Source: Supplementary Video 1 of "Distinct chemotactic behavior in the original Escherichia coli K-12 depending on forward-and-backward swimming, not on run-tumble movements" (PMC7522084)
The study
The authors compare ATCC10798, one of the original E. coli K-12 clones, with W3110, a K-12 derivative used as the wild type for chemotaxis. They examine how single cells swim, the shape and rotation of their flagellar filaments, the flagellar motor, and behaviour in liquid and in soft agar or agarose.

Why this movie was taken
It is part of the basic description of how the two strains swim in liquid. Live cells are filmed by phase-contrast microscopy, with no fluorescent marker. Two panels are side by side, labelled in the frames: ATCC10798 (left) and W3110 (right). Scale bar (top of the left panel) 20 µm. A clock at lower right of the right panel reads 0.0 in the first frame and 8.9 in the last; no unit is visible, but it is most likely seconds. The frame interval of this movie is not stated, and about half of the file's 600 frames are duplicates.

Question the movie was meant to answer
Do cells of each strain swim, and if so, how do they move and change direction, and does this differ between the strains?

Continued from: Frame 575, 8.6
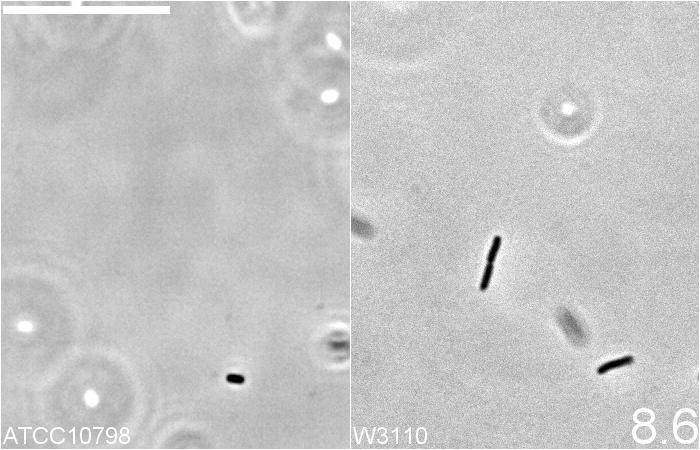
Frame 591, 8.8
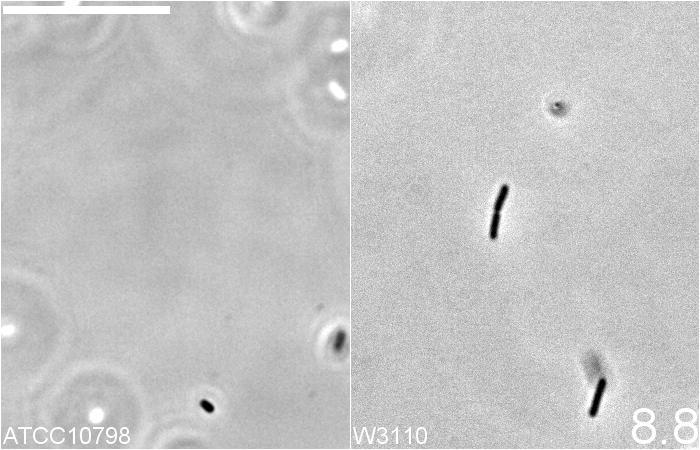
A W3110 rod launches a new run, which makes a tumble the better reading of its steady turn and glass contact less likely. Its body swings on for another 35–40° with little travel, then the cell moves off along its new axis at about 20 µm/s (clock as seconds), rocking 10–20°, as expected if the motors return to counterclockwise and the filaments rebundle. A blurred neighbour runs at about 24 µm/s until their images overlap, but it lies at another depth, so this need not be contact. The septating rod holds about 28 µm/s. The defocused W3110 cell's ring collapses around a darkening core, confirming that it swims toward focus, mostly in depth.

The focused ATCC10798 cell sustains its run at about 22 µm/s, repeatedly passing end-on, so strong wobble coexists with full-speed thrust. The edge cell still flips within about 1 µm. After nearly a second, a loose tether through a filament becomes plausible, since its earlier small shifts excluded only firm attachment.

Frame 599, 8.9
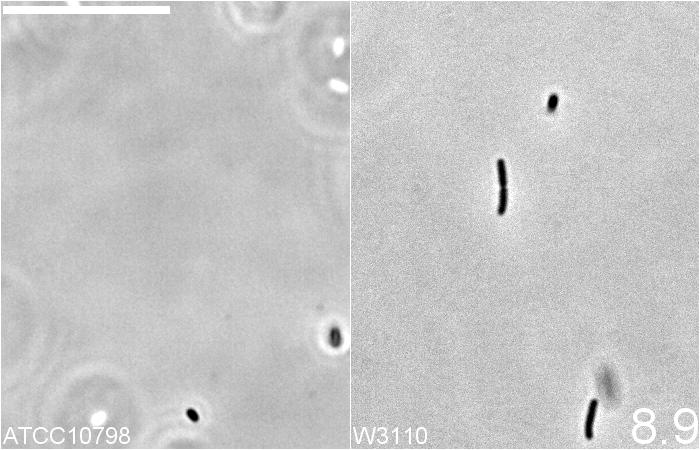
By the last frame, both strains are still running, and the W3110 cell that approached in depth has reached the focal plane. Its ring shrinks to a sharp, dark, nearly end-on body while it shifts only about 1 µm sideways, so its thrust points mainly along the optical axis. The relaunched W3110 rod and its blurred neighbour each hold about 20 µm/s (clock as seconds) and their images separate without an obvious deflection, supporting different depths. The septating rod swims at about 24 µm/s, its tilt and bend recurring at a similar pace, as expected for a rolling, kinked body.

The focused ATCC10798 cell covers about 2 µm at roughly 15 µm/s while passing end-on. The edge cell appears to turn through about 180° in one sense within 1 µm, strengthening the loose-tether idea, though a tumble remains possible.

Overall, both strains swim, but they change course differently. ATCC10798 cells mostly reverse by about 140–180° and retrace their paths, their bodies rolling at a steep tilt. W3110 cells run along their body axis, stall, swing and leave on new headings. Few cells are followed, so reversal and tumble rates cannot be compared.

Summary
*E. coli* swims by rotating helical filaments, each driven by a proton-powered motor. From other work, counterclockwise rotation of left-handed filaments gathers them into a bundle that drives a run, while clockwise rotation opens it and the cell tumbles (PMC6680979). The filaments are invisible here, so I infer their action from body paths.

Both strains swam by clock 1.1. W3110 rods typically ran at 20–30 µm/s, taking the clock as seconds and the scale as shared, with bodies close to their paths (median about 8° off). They paused, swung and relaunched (1.1–1.3, 4.6–5.3, 6.5–7.3, 7.6–8.0, 8.2–8.8), as expected for tumbles. A septating rod swam as one unit (6.6).

ATCC10798 cells are shorter and slower, about 8–22 µm/s, and their bodies turn over continually as they swim, lying a median of nearly 60° off their paths. They change course mainly by reversing: turns of about 140–180°, often back along the same track (2.4, 3.8, 4.5, 5.45, 6.0, 6.9, 7.1, 7.9, 8.3). One cell made most of these; two others reversed or turned sharply back, while one swam for more than two seconds without a reversal.

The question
Both strains clearly swim, crossing many body lengths on independent headings. They differ in how they change direction. W3110 runs and tumbles: it stalls, its body swings and it leaves on a new heading, clearest at 4.6–5.3. ATCC10798 runs and reverses with its body rolling: it slows for about a tenth of a second and backs up, clearest at 3.8, 4.5, 5.45 and 6.9–7.1. Tumbles usually turn a free cell by about 60° (PMC7326100), so repeated near-180° turns are unlikely to be chance. Only a handful of cells are followed, so rates cannot be compared, and a few slower turns (7.9) could still be tumbles.

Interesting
First, ATCC10798 probably reverses because motor switching flips the thrust without opening the bundle. In companion fluorescence movies of these strains, an ATCC10798 filament has a pitch near 1.1 µm, against about 2.3 µm in W3110, and one ATCC10798 cell goes from being pushed to being pulled with a filament still extended from the same side. Short-pitch curly filaments are right-handed (PMC3605589). If they keep that shape in both directions of rotation, switching would reverse thrust. Handedness is not resolved there, so confidence is moderate. High-speed filament imaging through many reversals, and swapping flagellin genes between strains, would test it.

Second, ATCC10798 arcs bend clockwise (0–1.5, 2.2–3.7) and W3110 arcs counterclockwise (2.0–4.4, 5.0–6.1). Near one glass surface, opposite senses would mean bundles turning in opposite directions, as expected if one is right-handed; but the two panels may show different surfaces. Confidence is low. Filming both strains at the same identified surface would decide.

Third, ATCC10798 bodies roll at a steep tilt while reaching about 20 µm/s (5.3, 8.8), their pose recurring roughly 10–19 times a second. Short length, the way the filaments join the body, or both could explain it. The roll is clear, its cause is not. Comparing length-matched cells would separate these effects.

